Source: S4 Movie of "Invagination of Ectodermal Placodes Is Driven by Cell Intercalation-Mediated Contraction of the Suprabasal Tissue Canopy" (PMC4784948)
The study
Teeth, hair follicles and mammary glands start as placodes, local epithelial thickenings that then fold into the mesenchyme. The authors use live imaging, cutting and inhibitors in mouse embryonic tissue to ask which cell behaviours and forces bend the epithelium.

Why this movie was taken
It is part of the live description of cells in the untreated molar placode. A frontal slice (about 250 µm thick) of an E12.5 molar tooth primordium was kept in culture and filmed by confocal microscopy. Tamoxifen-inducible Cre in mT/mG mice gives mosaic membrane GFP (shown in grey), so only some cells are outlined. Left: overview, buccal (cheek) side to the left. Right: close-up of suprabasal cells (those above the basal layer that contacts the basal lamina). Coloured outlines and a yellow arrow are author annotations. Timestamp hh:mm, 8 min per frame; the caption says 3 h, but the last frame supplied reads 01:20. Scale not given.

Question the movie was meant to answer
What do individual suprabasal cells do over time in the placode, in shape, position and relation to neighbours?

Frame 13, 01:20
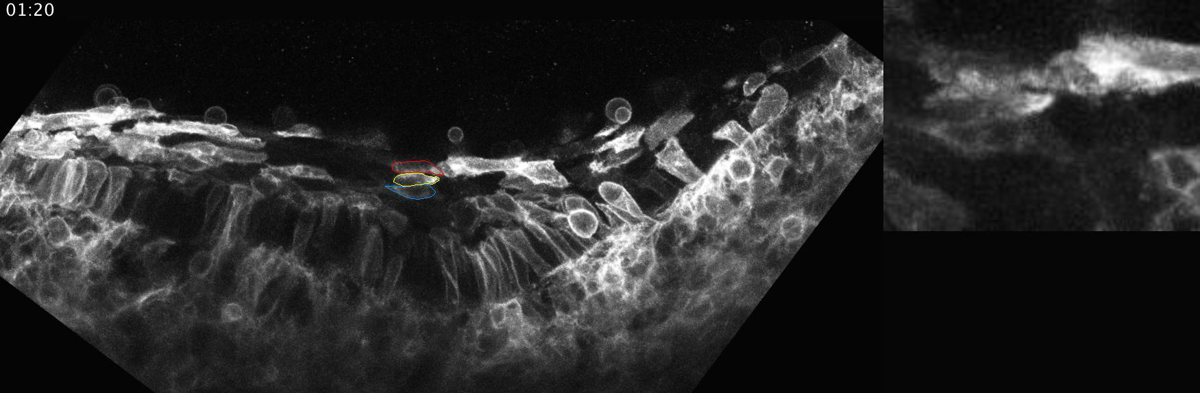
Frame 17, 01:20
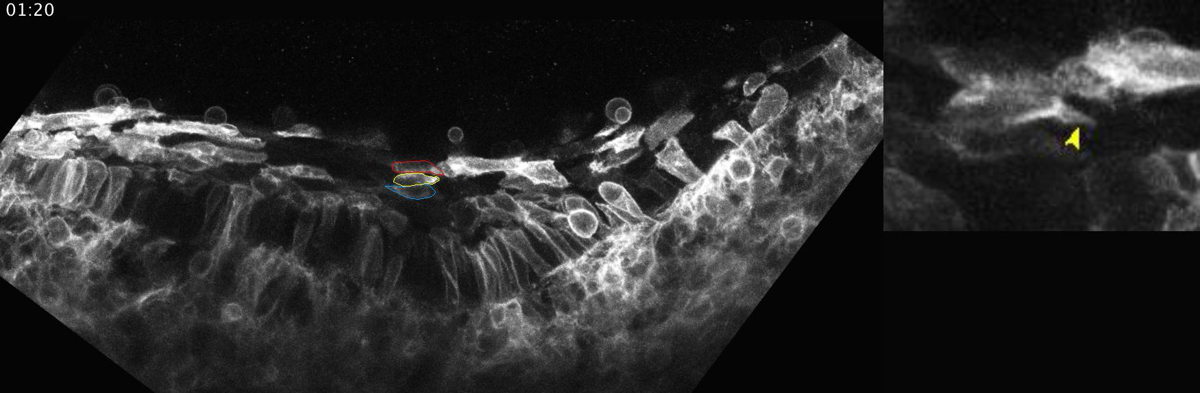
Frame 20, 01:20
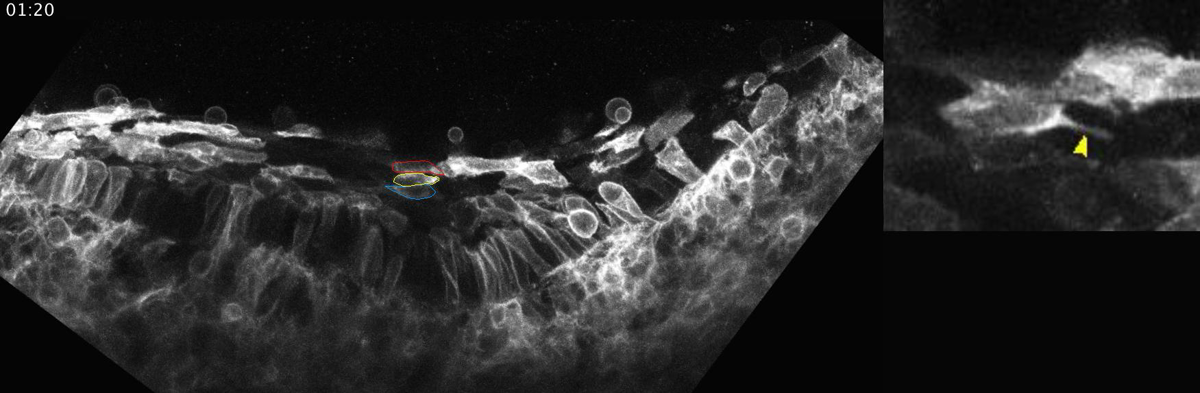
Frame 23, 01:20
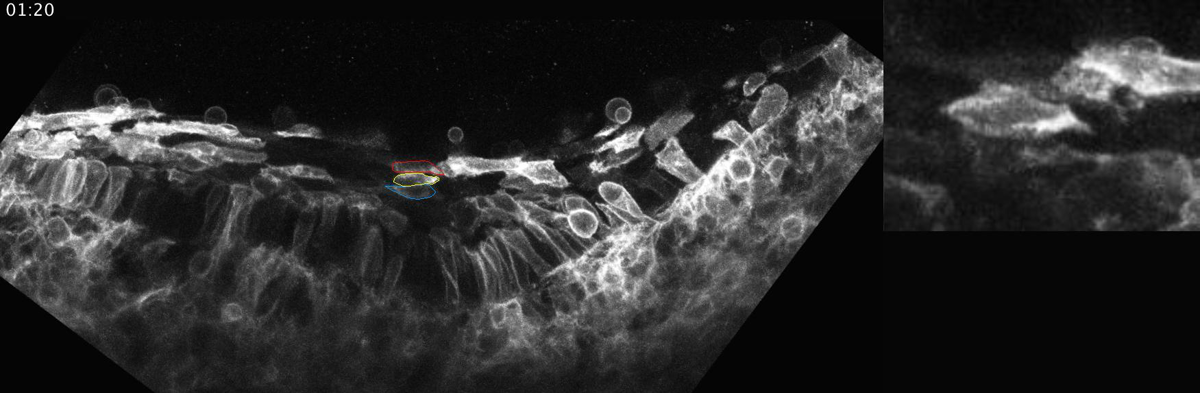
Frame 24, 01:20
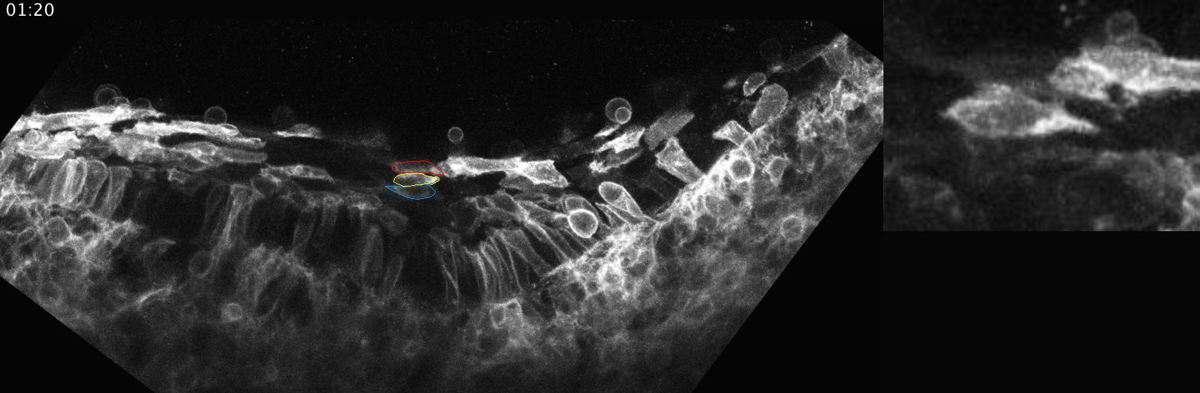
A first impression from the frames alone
A suprabasal cell extends, holds, withdraws and starts again a process from one fixed, membrane-bright corner. Seen: the cell's deep-lingual edge brightens and sharpens, and a thin process grows from the bright corner (15-17). The process holds (18-20) and is gone by 21; a stout wedge then tapers out from nearly the same site (22-24). The corner hardly moves relative to the cell body. The process points lingually and deeper, opposite to the buccal sliding of the cell above. Known: in other intercalating tissues, polarised protrusions grip neighbours and pull. Inference: the corner may be a persistent leading edge, or an adhesion point to the upper neighbour from which a protrusion repeatedly probes beneath an unlabelled cell. No neighbour is visibly pulled, so this could be exploration rather than traction.

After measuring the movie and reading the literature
A tooth-bud cell's arm extends, shortens, lengthens slightly
In a developing mouse tooth, one upper-layer cell pushed out a thin arm from a bright corner over about half an hour, pulled part of it back, and the remaining stump then lengthened slightly from about the same place.

What could not be tested comes first. No full 3D stack, actin or cadherin label, or count across cells is available, so site memory, adhesion and pulling are open. Everything below concerns one cell and one partial cycle.

In the molar placode, flattened suprabasal cells slide over one another and stack. The first reader saw the middle cell of one stack send a thin process from a bright corner, withdraw it and begin again. The process is real; the full withdrawal is not.

The close-up's timing had to be rebuilt: it starts 24 minutes ahead of the overview and contains held frames, so frames 14-24 cover about 1:36 to 2:48. The corner is bright from about 0:48. The process appears at 1:44 and lengthens from 31 to about 50-60 inset pixels by 2:16; eight earlier images give only 2-11 pixels. At 2:24 a stub remains. Its tip lies 29 pixels from the previous corner, so roughly half was lost, and reaches 43 pixels by 2:48. The corner keeps near the same part of the cell but sinks about 8 pixels more than the body.

The serious rival was a fixed ridge passing through focus. S5 shows the same tissue in neighbouring sections. Its clocks disagree, so I aligned the sections by a dividing cell and region matching. The process then appears in both at 1:44 and is long in both by 2:00-2:08, which a static drifting ridge would not do. The top section also shows a shorter tip at 2:32 that advances slightly afterwards. Against this, the 2:16-2:24 shortening is seen only in the inset, the inset blends or lies between the sections, and that blend drifts beforehand. Depth change may therefore contribute to the shortening and re-lengthening. Tracing in the middle section was inconsistent.

The process points lingually and deeper while the body stays put, which fits a leading protrusion. No neighbour is shown to be pulled: one lingual patch moved towards the cell, within the jitter of others. I established the sequence in no second cell.

The authors already arrow this process and call it long and dynamic. Fig 2B-C stops before it forms. Related papers report centripetal placode protrusions and persistent suprabasal convergence. What remains unreported is slight re-lengthening near one corner in one cell: a small detail of a described behaviour.

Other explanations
1. Focus or depth change. For the whole event (constant ridge drifting through focus), about 7%: contradicted by simultaneous appearance in two sections. For part of the shortening or re-lengthening, about 20%: the lower cell fades and a new layer appears in f20-22 and the blend weights drift; against, the top section also has a shorter tip by 2:32.
2. Encoding, arrow or splice artefact, under 3%: held frames and wrong clocks are real, but the process is also in the unannotated S5 copy and arrow pixels were masked.
3. Process of a dim neighbour touching the corner, about 10%: it is dim beside the corner in f18-20; against, in f15 it is continuous with the corner and grows outward.
4. Retraction fibre or passively drawn tether at the thin f20 stage, about 20%: it thins at maximum length; against, the body stays within about 6 px in x while the tip moves outward. Actin imaging, not available, would separate these.
5. Traction on a neighbour: not shown. The lingual shoulder patch moved from +5 px (f18) to -9 px (f22) in x, then to -3 px; this is towards the cell and could fit a pull, but other patches jitter by several px over the same frames.

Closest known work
Nearest: PMC4784948 (source, opened): same cell and process, arrowed, called long and dynamic. Left as new: only the kinetics and the slight re-lengthening at about the same corner, in 1 cell.
Nearest other paper: PMC7217937 (opened, passages): dynamic, centripetally directed apical protrusions in salivary and tooth placodes, blocked with Arp2/3 inhibition; basally attached cells rather than suprabasal cells, and no site-memory measure in the passages read.
PMC11192418 (opened, passages): mT/mG imaging of mouse incisor; persistent suprabasal convergence needs myosin II; tracks cells, not suprabasal protrusion cycles.
Abstracts only, leads not tests: PMC7588466 (E-cadherin focuses bleb-type protrusions to the front of zebrafish germ cells), PMC12509490 (medially polarised protrusions, zebrafish neural plate), PMC7688310 (polarised lamellipodia, lateral line), PMC4760321 (tooth placode stratification).

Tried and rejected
By its printed clock S5 top seemed to replay the inset about 16 min late, which would have meant focus drift; dating by cell division showed a clock stamped across held frames, and the lag vanished. 01:20 as the end of the close-up: rejected, it runs to about 2:48. My own earlier statement that most of the process was withdrawn: rejected, since the corner pick had moved; tip positions show about half. Global sharpness was uninformative because annotations raise it. Middle-row ridge tracing was unreliable. Neighbour pulling: not above patch jitter.

